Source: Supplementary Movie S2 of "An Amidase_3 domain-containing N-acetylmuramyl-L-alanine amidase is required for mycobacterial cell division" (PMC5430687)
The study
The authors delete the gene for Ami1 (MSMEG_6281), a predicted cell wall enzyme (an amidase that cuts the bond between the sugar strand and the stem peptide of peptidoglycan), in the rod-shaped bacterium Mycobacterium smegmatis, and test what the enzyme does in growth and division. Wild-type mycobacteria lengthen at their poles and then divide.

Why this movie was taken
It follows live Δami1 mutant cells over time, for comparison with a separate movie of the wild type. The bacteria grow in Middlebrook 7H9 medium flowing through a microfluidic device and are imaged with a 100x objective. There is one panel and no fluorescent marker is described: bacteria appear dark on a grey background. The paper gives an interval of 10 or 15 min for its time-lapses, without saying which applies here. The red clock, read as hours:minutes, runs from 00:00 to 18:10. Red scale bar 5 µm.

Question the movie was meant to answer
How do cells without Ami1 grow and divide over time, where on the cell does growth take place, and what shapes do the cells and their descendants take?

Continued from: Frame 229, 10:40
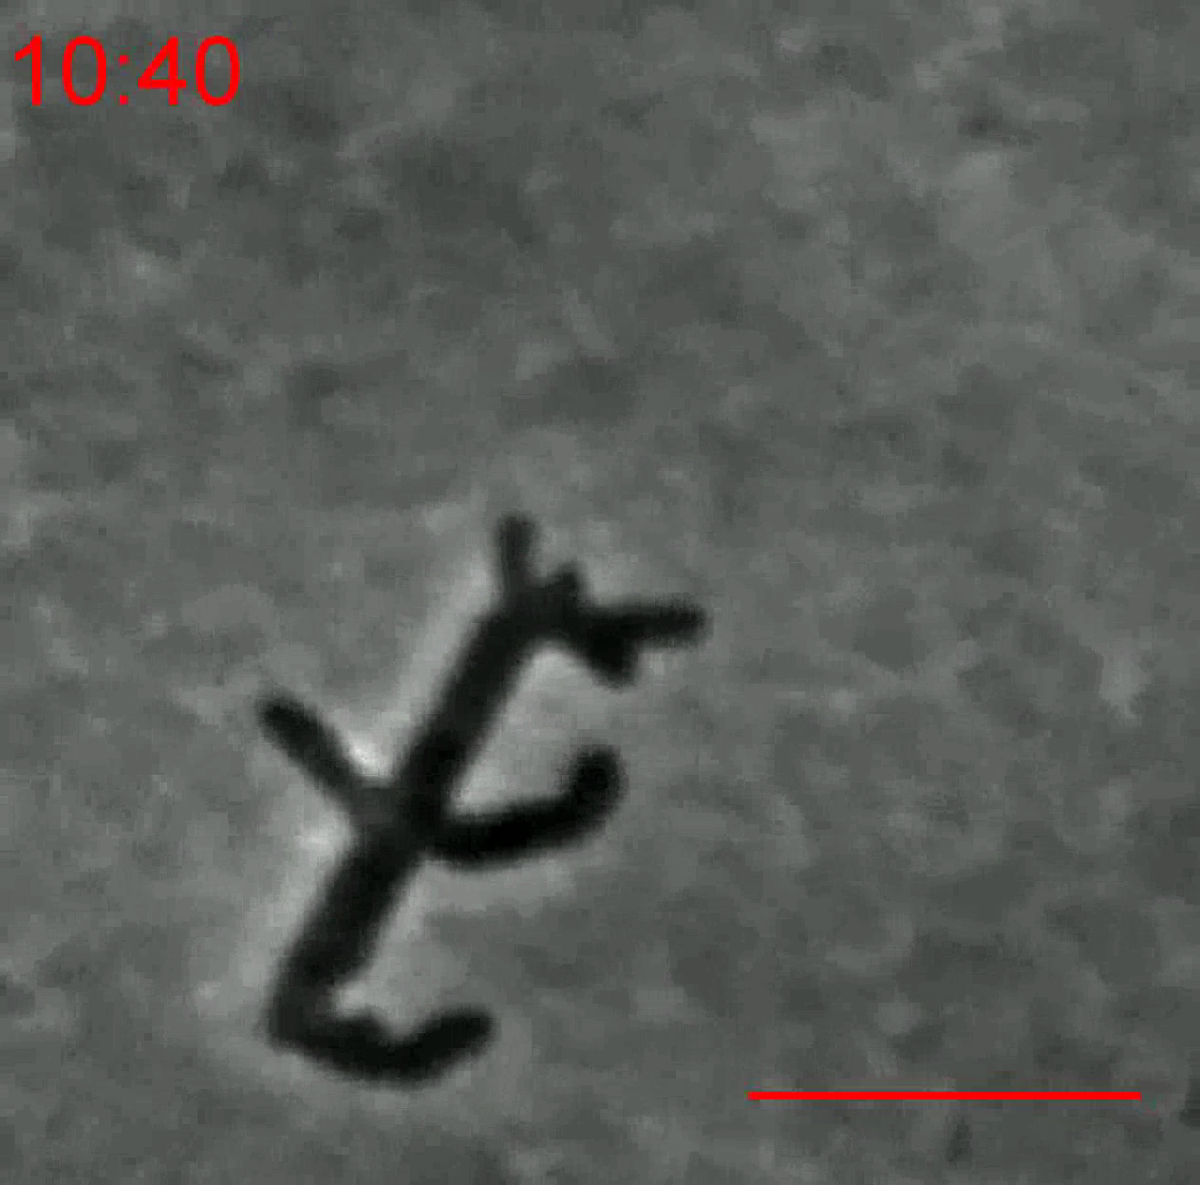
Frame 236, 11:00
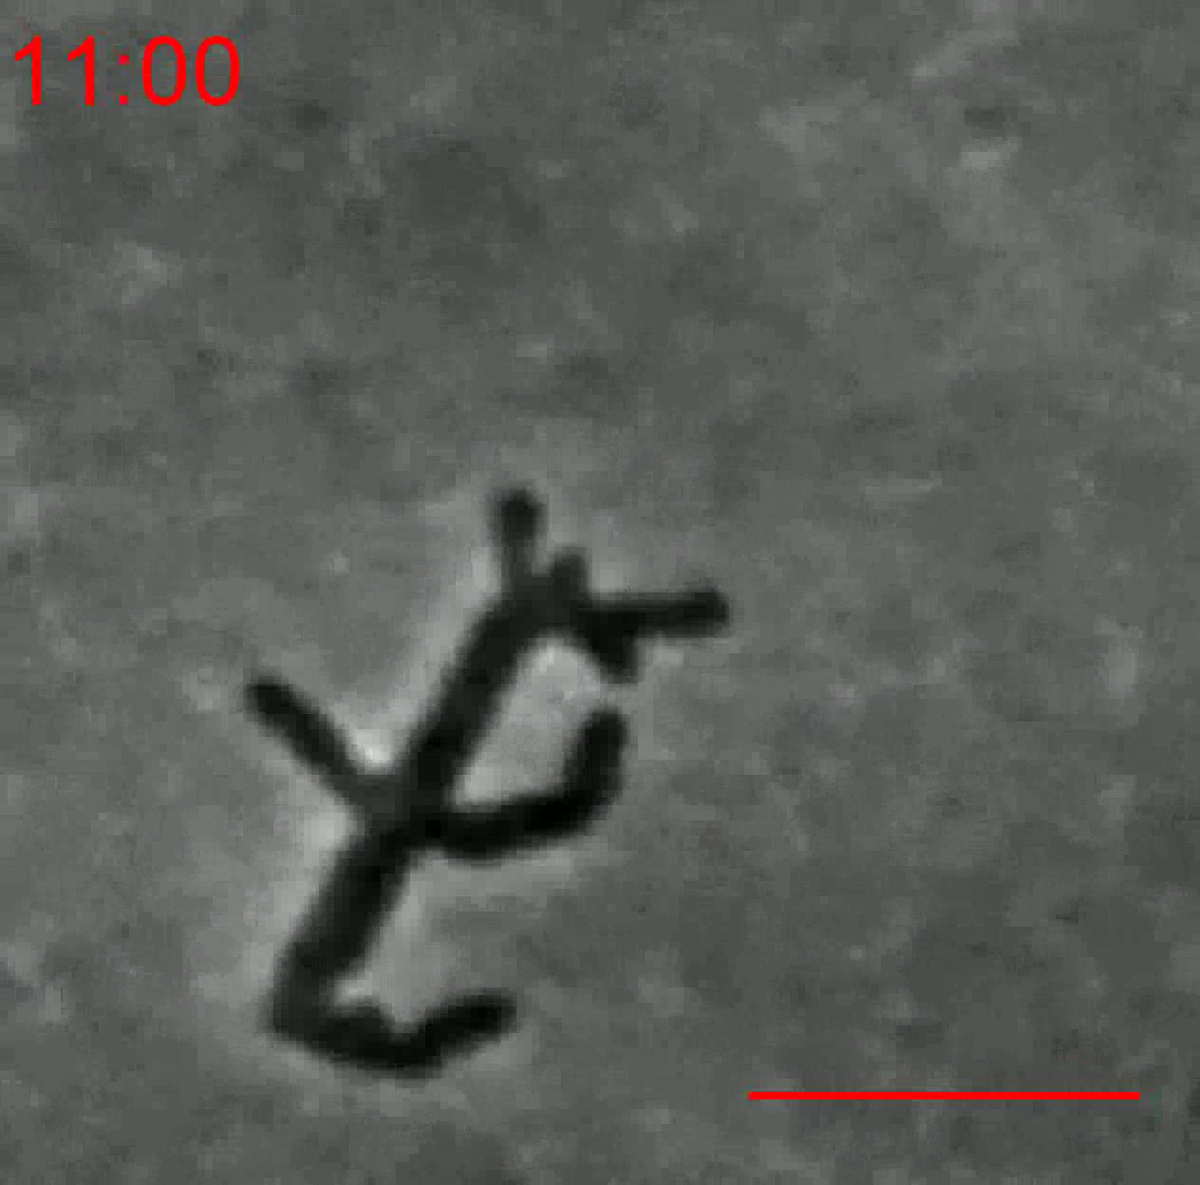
The mutant keeps elongating from all five tips without visibly dividing, each adding roughly 0.3–0.5 µm in 20 minutes. That is close to 2 µm in total, faster than the average over the previous interval. It suggests that many tips can sustain brisk growth together without Ami1, although a loss of focus at 10:50 limits the comparison to the two ends.

The older central branch advances most. Its bend stays where it formed while a fairly straight segment extends beyond it toward the hooked pole, so the wall behind the tip is holding its shape and the lopsided insertion was probably temporary. A narrow gap remains ahead, so contact with that arm did not cause the turn.

Beside the elbow branch, the small bump lengthens by about 0.2 µm and may be becoming a sixth growing tip. The neighbouring lobe of the hooked pole does not advance, so growth sites so close together can be unequally active, probably because the elongation machinery is unevenly shared. Trunk length is unchanged.

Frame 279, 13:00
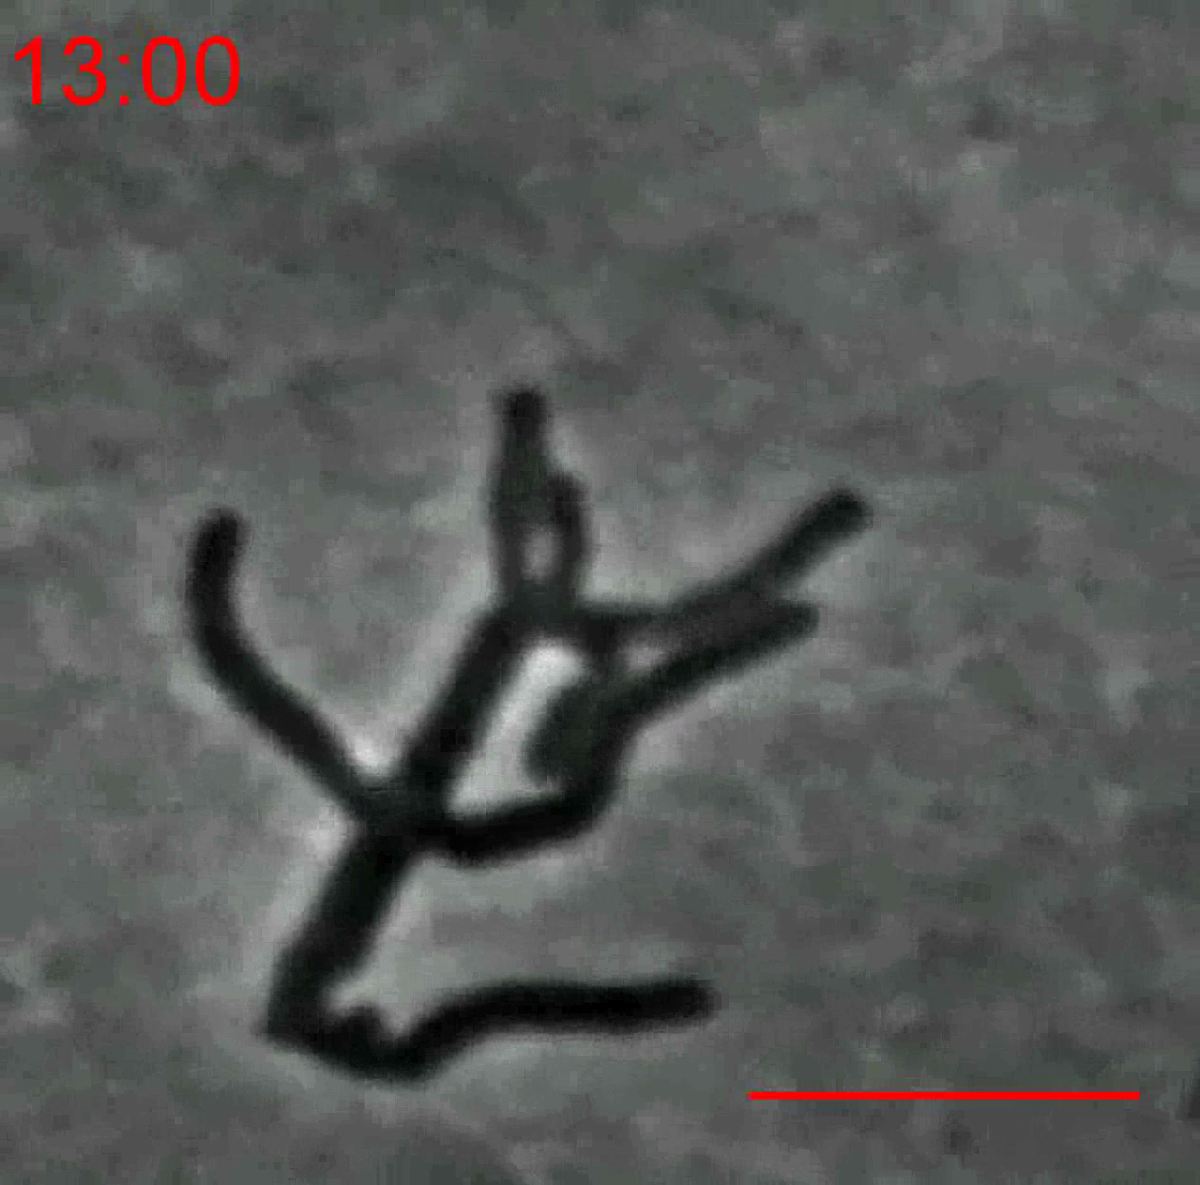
The mutant now grows from seven tips, still without visibly dividing. They add roughly 13 µm in two hours, so the fast pace is sustained rather than a burst.

The older central branch reaches the stalled lobe of the hooked pole by about 11:20 and within 20 minutes veers outward, beside the hooked pole's own process. Contact probably redirected this tip. The opposite branch also curves, after 12:20, with nothing visible in its way, so uneven wall insertion at the tip remains the likelier cause there.

The small bump beside the elbow branch lengthens by about 1 µm, confirming a sixth growing tip. From about 12:20 the lobe seems to push past the central branch into the enclosed space, so its earlier stall was probably a pause; a new bud from that branch is possible where the outlines overlap. The kinked pole extends about 2.5 µm, while the trunk stays fixed in length.

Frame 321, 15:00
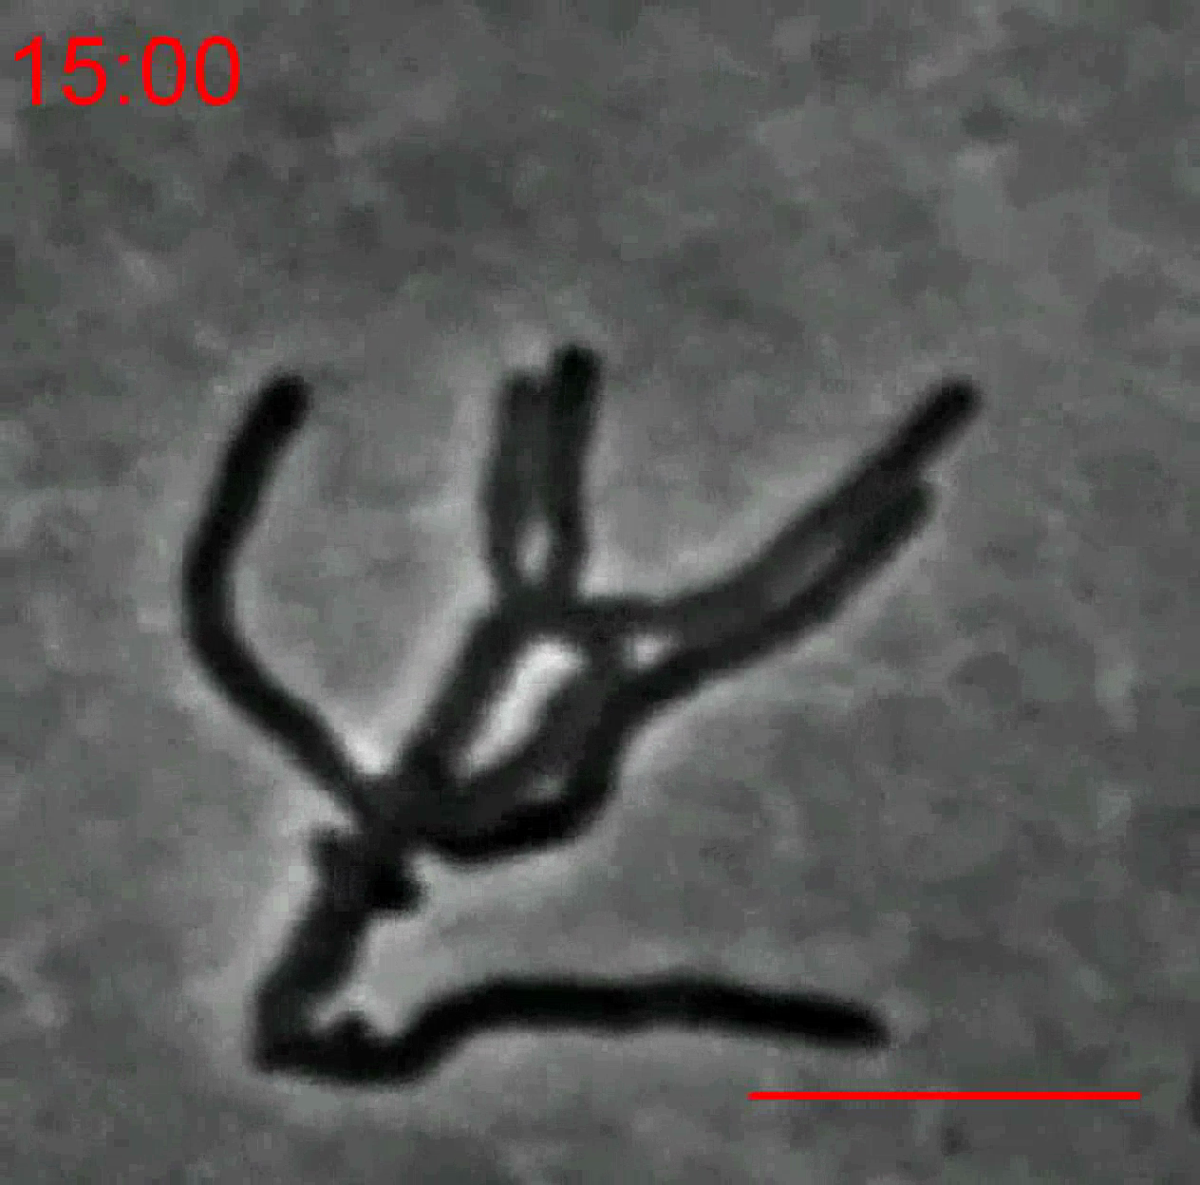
The mutant starts new growth in trunk wall that had been inert. Between the central branches and the kinked pole, small bumps appear on both flanks by about 14:20 and reach roughly 0.3–0.5 µm by 15:00. This repeats the opposed pair of buds seen mid-cell, and the two bumps are staggered, as if two new poles were pushing past each other. That favours a division site here, but does not show whether its septum is cleaved. In the companion wild-type movie, sisters that have divided yet still touch also send out staggered, paired tips, and the same pattern follows at FtsZ-ring sites in the authors' FtsZ movie of this mutant. The trunk stays straight across the site, so there is no V-shaped snap, but a straight separation (PMC4999543) or an uncleaved septum would both fit. The tip in the enclosed space reaches the central junction around 13:40–14:00, so one bump could instead be that tip emerging beyond it.

Most older tips still extend about 1.3–2.4 µm. The elbow branch, however, nearly stops, and its neighbour overtakes it after 14:20. Such close tips probably share limited elongation machinery or precursors, or belong to separate compartments with different growth rates.

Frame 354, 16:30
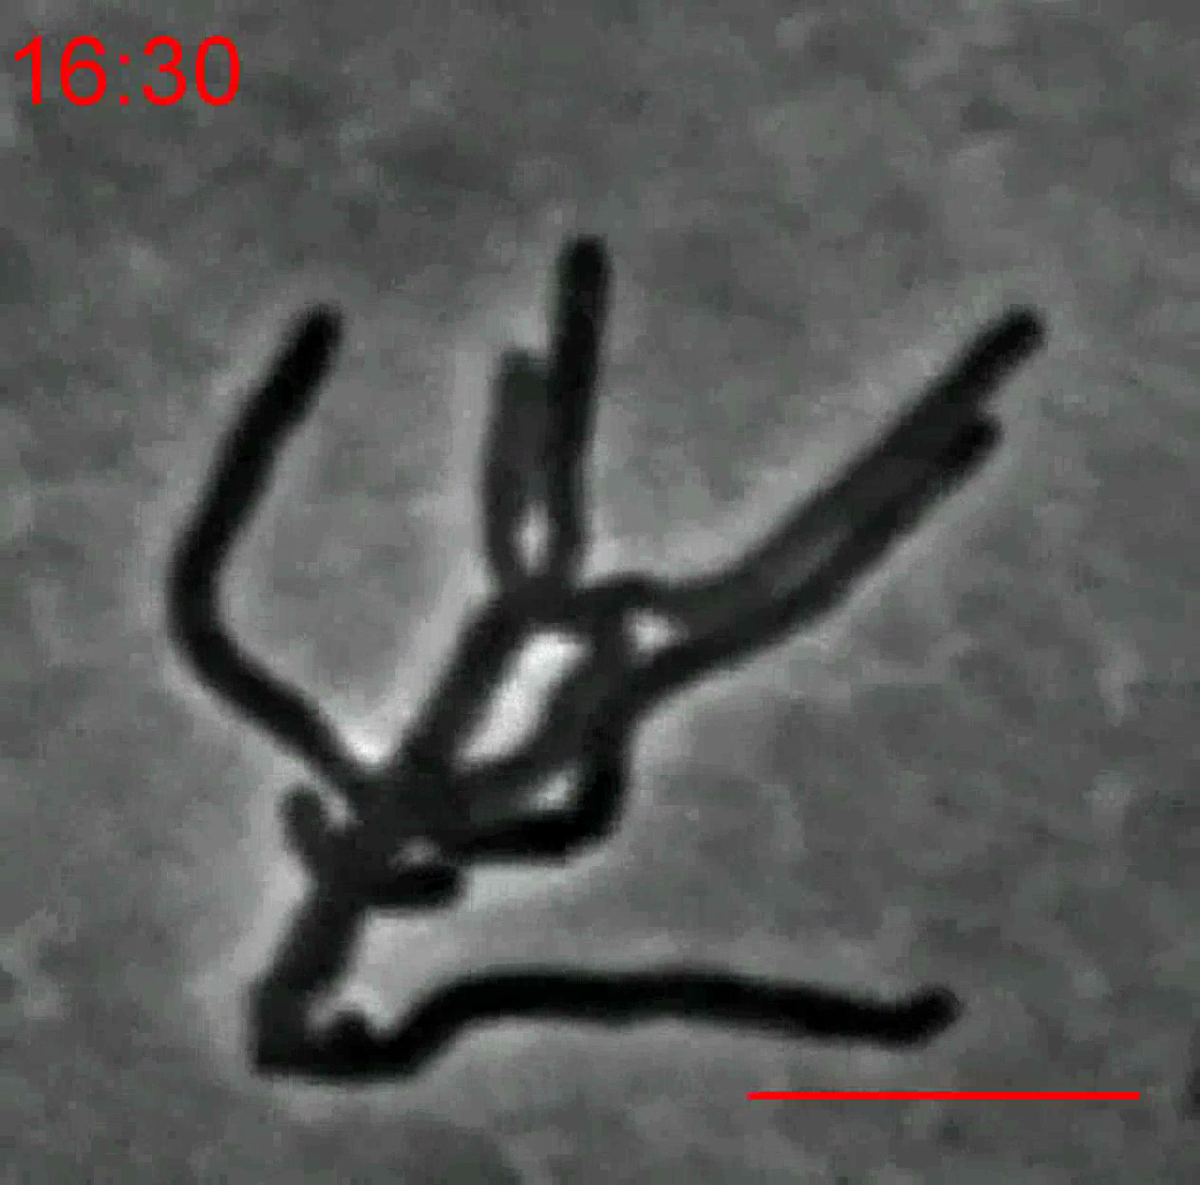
The mutant turns its two new trunk bumps into short branches, so this stretch of old wall now holds a second opposed pair of growing tips. Each gains about 0.5–0.7 µm. One curves back alongside the thinner central branch and the other runs out beneath the older one. A gap now separates most of the latter from the central junction, making a local bud more likely than the enclosed tip emerging, though overlap hides its base. The divergence fits two new poles at a division site, cleaved or not: the halves stay in line with no visible break, but sisters that part without snapping would look the same.

The older central branch begins to fold at its first bend, which had held an angle near 120° for hours. From about 15:30 it closes to about 100° by 16:30, and the gap beside the enclosed outgrowth widens. Growth within the tangle may be pushing the branch outward. A hinge opening at a division site in the branch is the other possibility, since wild-type sisters fold in this way as they part.

Most older tips still add about 0.8–1.6 µm, while the elbow branch adds only about 0.3 µm, so its near-arrest persists. The kinked pole's tip turns toward the branches from about 16:00 with nothing in its way, probably through lopsided wall insertion.

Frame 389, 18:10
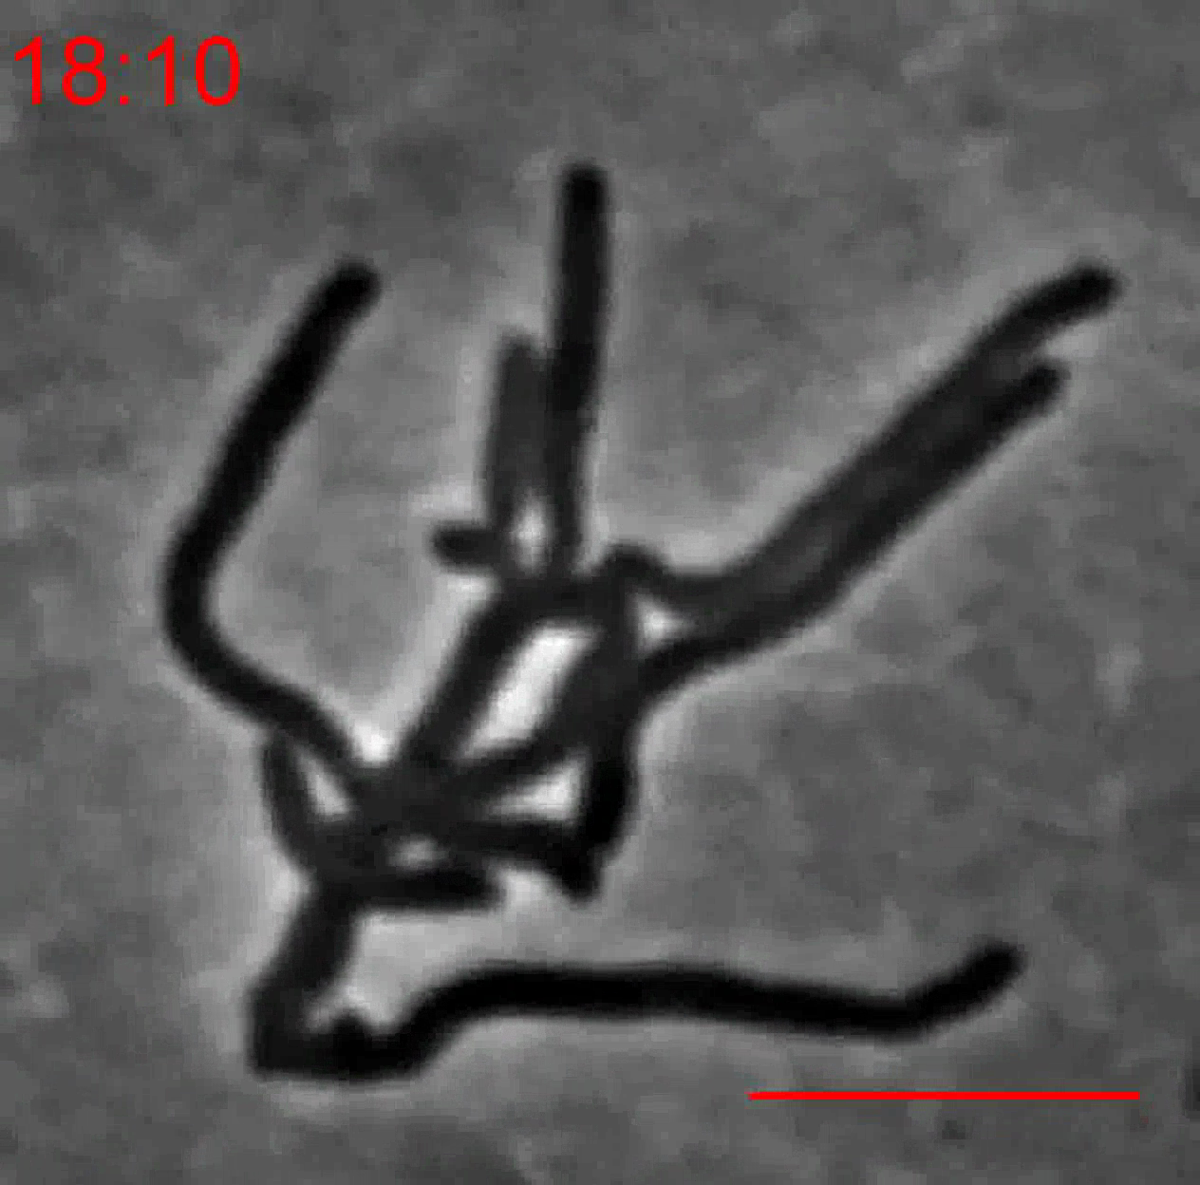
The mutant now branches from its branches, turning older wall into fresh growth sites. A bump appears near the base of the nearly arrested elbow branch by about 17:00 and becomes a side branch about 0.7 µm long, while the elbow tip adds only about 0.2 µm. Elongation machinery may have reassembled there, perhaps beside a septum.

The older central branch's first bend closes further, from about 100° to 90°, and from about 16:50 a spike grows from its outer face. The folding began well before the spike, so the bud did not start it. Fold first, then a tip at the vertex, is the sequence that dividing sisters show in the companion wild-type movie, so a division hinged at this bend is plausible; pushing from inside the tangle followed by an ordinary lateral bud remains possible. A shoulder on the hooked arm also rises, where budding, hinging and buckling look alike.

Most long tips gain 0.7–1.1 µm, and the paired trunk branches roughly 0.5–0.9 µm, one reaching the thinner central branch. After 18 hours no daughter has visibly moved away: one rod has become a branched network still in contact. That fits Ami1 helping daughters separate and growth stay polar, but contact alone does not prove failed cleavage, because divided wild-type sisters can also remain touching.

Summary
Mycobacteria lengthen by adding wall at their poles, then separate when hydrolases weaken the shared septal wall and it snaps. In this Δami1 lineage, tip growth continued but its sites multiplied and no daughter visibly moved away. The founder, a nearly normal rod at 00:00, slowly raised a bud just off mid-cell by 02:20, a blunt knob by 04:40 and an opposing bump by 07:00. Growth accelerated before 09:20. By 10:40 five tips were elongating, and by 13:00 seven, while the trunk between the two elbows barely lengthened. Even that old wall was not permanently inert: a second opposed pair of buds appeared on the trunk from 14:20. From 15:30 the older central branch folded at its first bend, and from about 17:00 branches budded from older branches. By 18:10 one rod had become a network in contact throughout, with roughly 60 µm of total arm length. Ectopic poles, probably organised by Wag31, explain the near-cylindrical arms; in the authors' DivIVA movie of this mutant, a focus marks the side-branch site and then its tip. Division sites, cleaved or not, could explain the opposed pairs, but no septum was visualised here.

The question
The movie answers partly. It shows clearly where growth occurs: at both original poles and at new sites on side walls and branches, while the trunk keeps its length (compare 07:00, 10:40 and 15:00). It also shows shape clearly: a rod becomes a bent, repeatedly branched network (15:00, 18:10). Division is only partly answered. No daughter moves away over 18 hours, and the trunk stays straight at both bud pairs, but *M. smegmatis* sisters can part while staying aligned (PMC4999543). The branch that folds from about 120° to 90° and then grows a tip at the vertex (15:00–18:10) may be one hinged division. The companion wild-type cell folds at mid-cell within about two hours, and its divided sisters stay in contact while sending out staggered paired tips, so contact and pairing alone do not set the mutant apart; the unpaired elbow branches and the long delay are stronger differences. Without a membrane label, individual descendants cannot be identified. With one founder, the link to Ami1 needs more lineages and complementation, although others report multiseptate, branching chains in this mutant (PMC7064781).

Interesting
1. New branches twice arise as nearly opposed pairs, near mid-cell (02:20–07:00) and farther along the trunk (14:20–15:00). They may be blocked poles at an uncleaved septum, or new poles of sisters that have separated but still touch, as in the wild-type movie. The pairing is clear, the cause open, and elbow and branch buds appear unpaired. Membrane dye, tagged Wag31 and electron microscopy would test it.

2. Long tips slow from roughly 1 µm per hour or more around 11:00–13:00 to about 0.4–0.7 µm per hour after 16:30, although medium flows. The network's visible area nevertheless grows at a near-steady 3 µm² per hour from 11:00 to 16:30, so more tips may be sharing a limited supply of precursors or machinery. I am fairly sure of the slowing, unsure of the cause. Fluorescent D-amino acid pulses and wild-type tips under identical flow would help.

3. The elbow branch nearly stops after 13:00 while its close neighbour overtakes it, then a side branch appears near its base by about 17:00. Growth machinery may have relocated, or separate compartments may grow differently. The event is clear but single. Tracking Wag31, and photobleaching cytoplasmic GFP to test continuity, could distinguish these.

